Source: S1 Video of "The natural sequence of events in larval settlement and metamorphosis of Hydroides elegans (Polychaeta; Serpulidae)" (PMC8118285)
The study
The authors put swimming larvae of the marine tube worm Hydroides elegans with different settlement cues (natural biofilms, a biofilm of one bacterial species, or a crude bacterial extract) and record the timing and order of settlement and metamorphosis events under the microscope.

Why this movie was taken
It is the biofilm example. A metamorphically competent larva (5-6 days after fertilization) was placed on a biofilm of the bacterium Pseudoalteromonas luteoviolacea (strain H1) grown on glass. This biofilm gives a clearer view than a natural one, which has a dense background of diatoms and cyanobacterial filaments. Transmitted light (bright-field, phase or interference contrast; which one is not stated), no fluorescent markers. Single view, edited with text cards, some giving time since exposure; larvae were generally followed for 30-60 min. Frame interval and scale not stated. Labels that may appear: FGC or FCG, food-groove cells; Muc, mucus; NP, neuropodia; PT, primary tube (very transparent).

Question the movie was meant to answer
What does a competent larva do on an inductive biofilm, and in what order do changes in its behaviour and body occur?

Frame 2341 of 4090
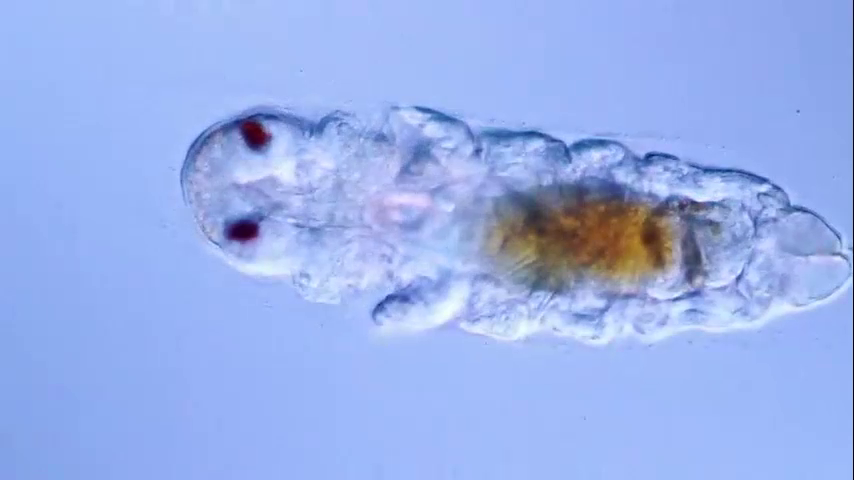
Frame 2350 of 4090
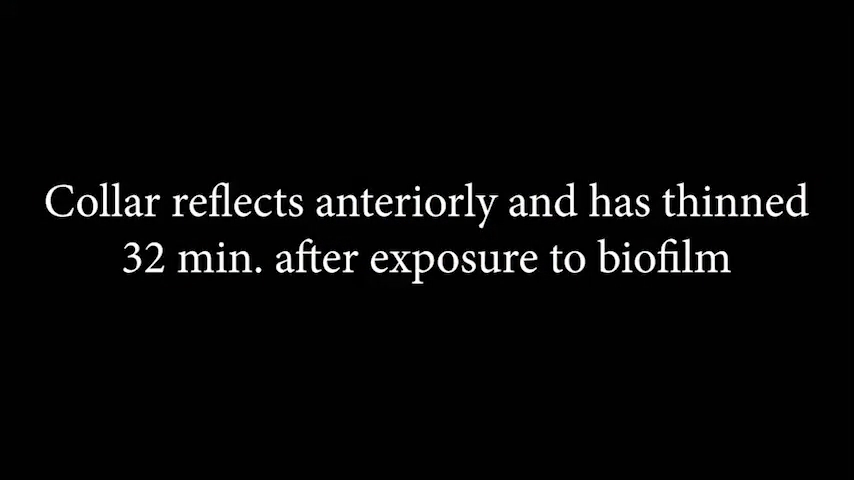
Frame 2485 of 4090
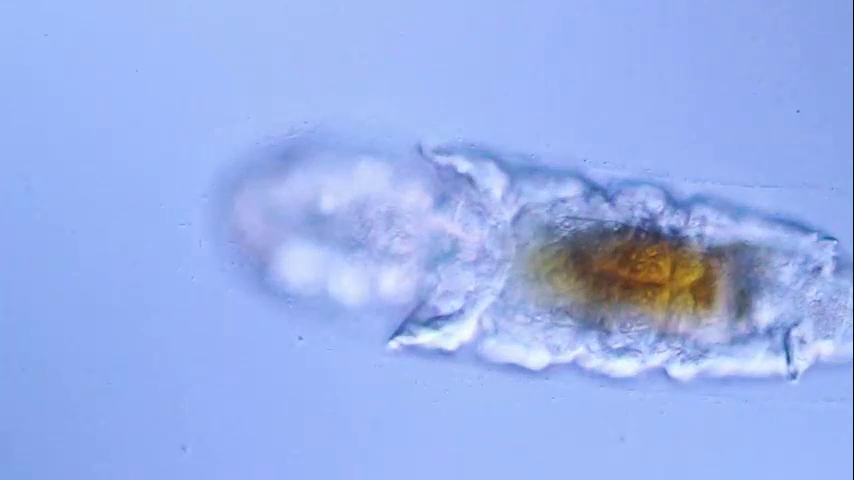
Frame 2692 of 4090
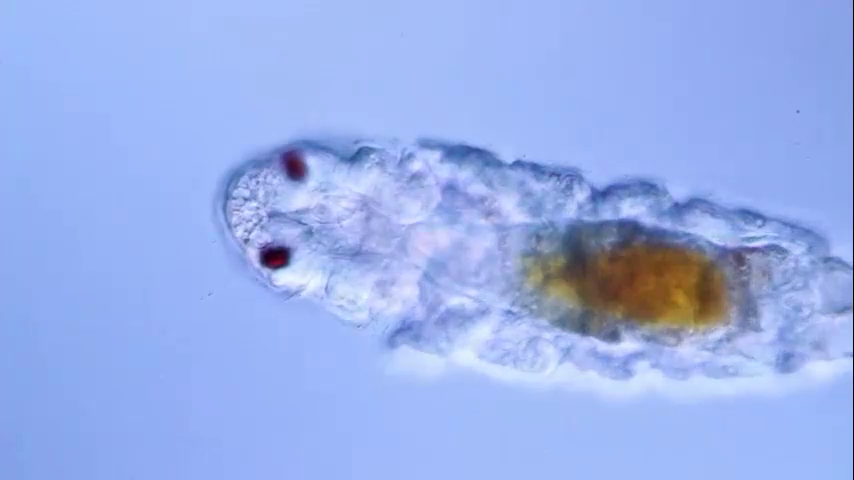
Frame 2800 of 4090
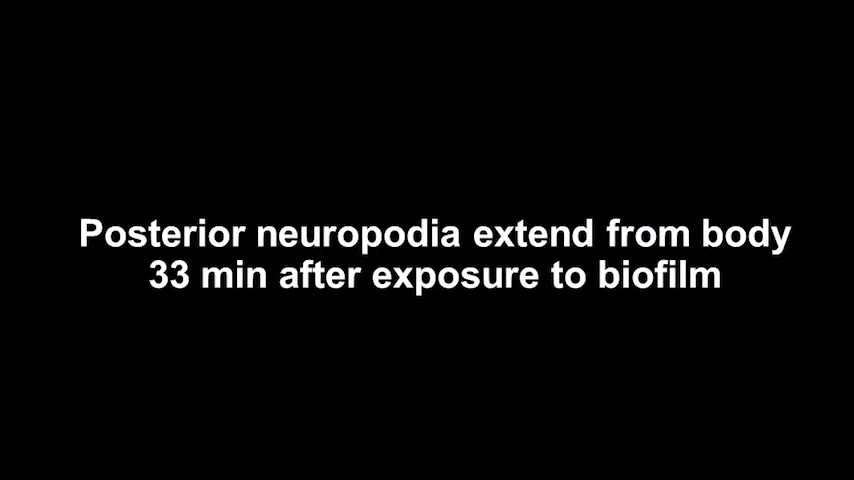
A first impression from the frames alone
Posterior neuropodium may be out before the 33 min card. At 2485 and 2510 a sharp-edged, angular spur stands at the hind trunk beside the tail. At 2735 the opposite body edge runs on as a smooth fold that stops beside the narrower tail. Both precede the card, and both resemble the lobe labelled NP at 3073. My earlier note said no lobe was seen beforehand. By inference, extension could begin together with the collar turning, driven by one rise in body-fluid pressure or one muscle event, rather than as a separate later step. The spur could also be tube edge or a contracted body fold.

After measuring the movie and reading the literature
Hind "toes" are out by the 32-minute clip
In the one worm filmed on a biofilm, the sharp spur beside the tail is most likely debris on the glass, but separate dark-tipped lobes suggest that the hind "toes" were already out in the clip before the caption announcing them, a shift of about a minute in an event the paper already reports.

First, the limits. This is one larva in one movie. The test that would settle the timing, continuous unedited footage with a clock, cannot be run here. The available negative control came out against shape alone: in S2, where toes are scored "none", a pointed lobe stands beside the tail, as in Fig 4.

When a Hydroides larva settles it makes a tube, sheds its swimming cilia, turns its collar forward and pushes out toe-like lobes (neuropodia) from the third segment. The first reader thought a toe was out before the 33 min card, pointing to a sharp spur at 2485-2510.

The spur is very probably not worm. It is sharp only when the trunk is blurred and specks on the glass are in focus. It holds position within 2 px over 2486-2542, and a matching facetted shape lies free in clear water at 2066. The match score is modest (0.61), but the outline is plain by eye. A dark bar also stays put at 2955-3172 while the labelled toe moves; that it is the same object is inference.

The broader claim rests on other evidence. In the clip after the 32 min card, all 11 frames with a sharp upper hind feature show it at the body outline; 35 frames could not be scored. It is dark-rimmed and overhanging at 2479 and 2549-2577, and both sides end in a square step at 2745-2752. This resembles the labelled toe at 3074-3102. In the previous clip a similar crescent lies inside the wall, but in only 2 of 12 frames (2290, 2311). The same measure misreads wall features elsewhere in that clip, and in the 36 min clip 2 of 9 scored frames show an outer trough. The count therefore supports, but does not prove, emergence between the two clips.

The proposed single pressure or muscle event is untested. What can be seen leans against it: a collar lobe already points forward at 2304-2311, while the crescent is still inside the wall. The paper likewise puts the collar first.

The paper reports and times eversion: 24-42 min on natural biofilm, 37-42 on this bacterium. This larva's 33 min card is earlier than the second range, and its toes precede its 36 min food-groove card, although the table's means run the other way. What is left as new is that small mismatch and a roughly one-minute shift. Low interest.

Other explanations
R1. The spur is the neuropodium (first reader): about 5%. For: it sits at the lower hind edge. Against: glass-side focal plane and the same shape free in water at 2066.
R2. The lobes are contracted third-segment folds, not everted toes: about 20%. For: rounded shoulder at 2276-2339, pointed lobe in S2 and Fig 4. Against: overhanging dark-rimmed tip, steps on both sides, likeness to the labelled NP.
R3. The inside-to-outside change is roll or focus, so toes may have been out even before the 32 min clip: about 25%. For: only 2 of 12 frames show the inner crescent; roll hides a toe at 3354. Against: both eyes are in view and dark at 2290 and 2311, so little roll.
R4. Collar turning and toe eversion are one pressure or muscle event: about 10%. For: both are visible in the 32 min clip. Against: a collar lobe already points forward at 2304-2311, while the crescent is still inside the wall; text puts the collar earlier. Pressure and muscle activity were not measured.
R5. Card imprecision or editing: compatible with the main reading; a one-minute offset is within what edited cards can mean.
The percentages for R2 and R3 overlap and do not sum with the main reading.

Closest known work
PMC8118285 (opened; nearest): same event, species and movie, with eversion described and timed. Left over: only that this larva's toes appear about a minute before its card, and that the card itself lies outside the table's range. PMC6748791, PMC11796346, PMC11271524 (each opened by keyword): H. elegans metamorphosis; no match for the collar and neuropodium terms searched. PMC4705615 (Sabellaria uncini; listing only, not opened): chaeta formation, not eversion timing. Carpizo-Ituarte and Hadfield, on wild biofilm, was seen only through the source's citation.

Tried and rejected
Spur as worm tissue (free-standing match at 2066). Frame 2735 as proof (focal plane unsuitable). Automatic lower-edge step height (unstable). Glass-speck tracking as a stage reference at 2955-3172 (many scores below 0.5). Upper-crescent template across clips (0.56-0.68 at 36 min, where a toe is visible). Outer-wall test as a stand-alone detector (picks wall features at 25 min; 2 of 9 scored 36 min frames fail). S2 as a clean negative (a lobe is visible). 20 min clip hind trunk (too mobile and blurred).

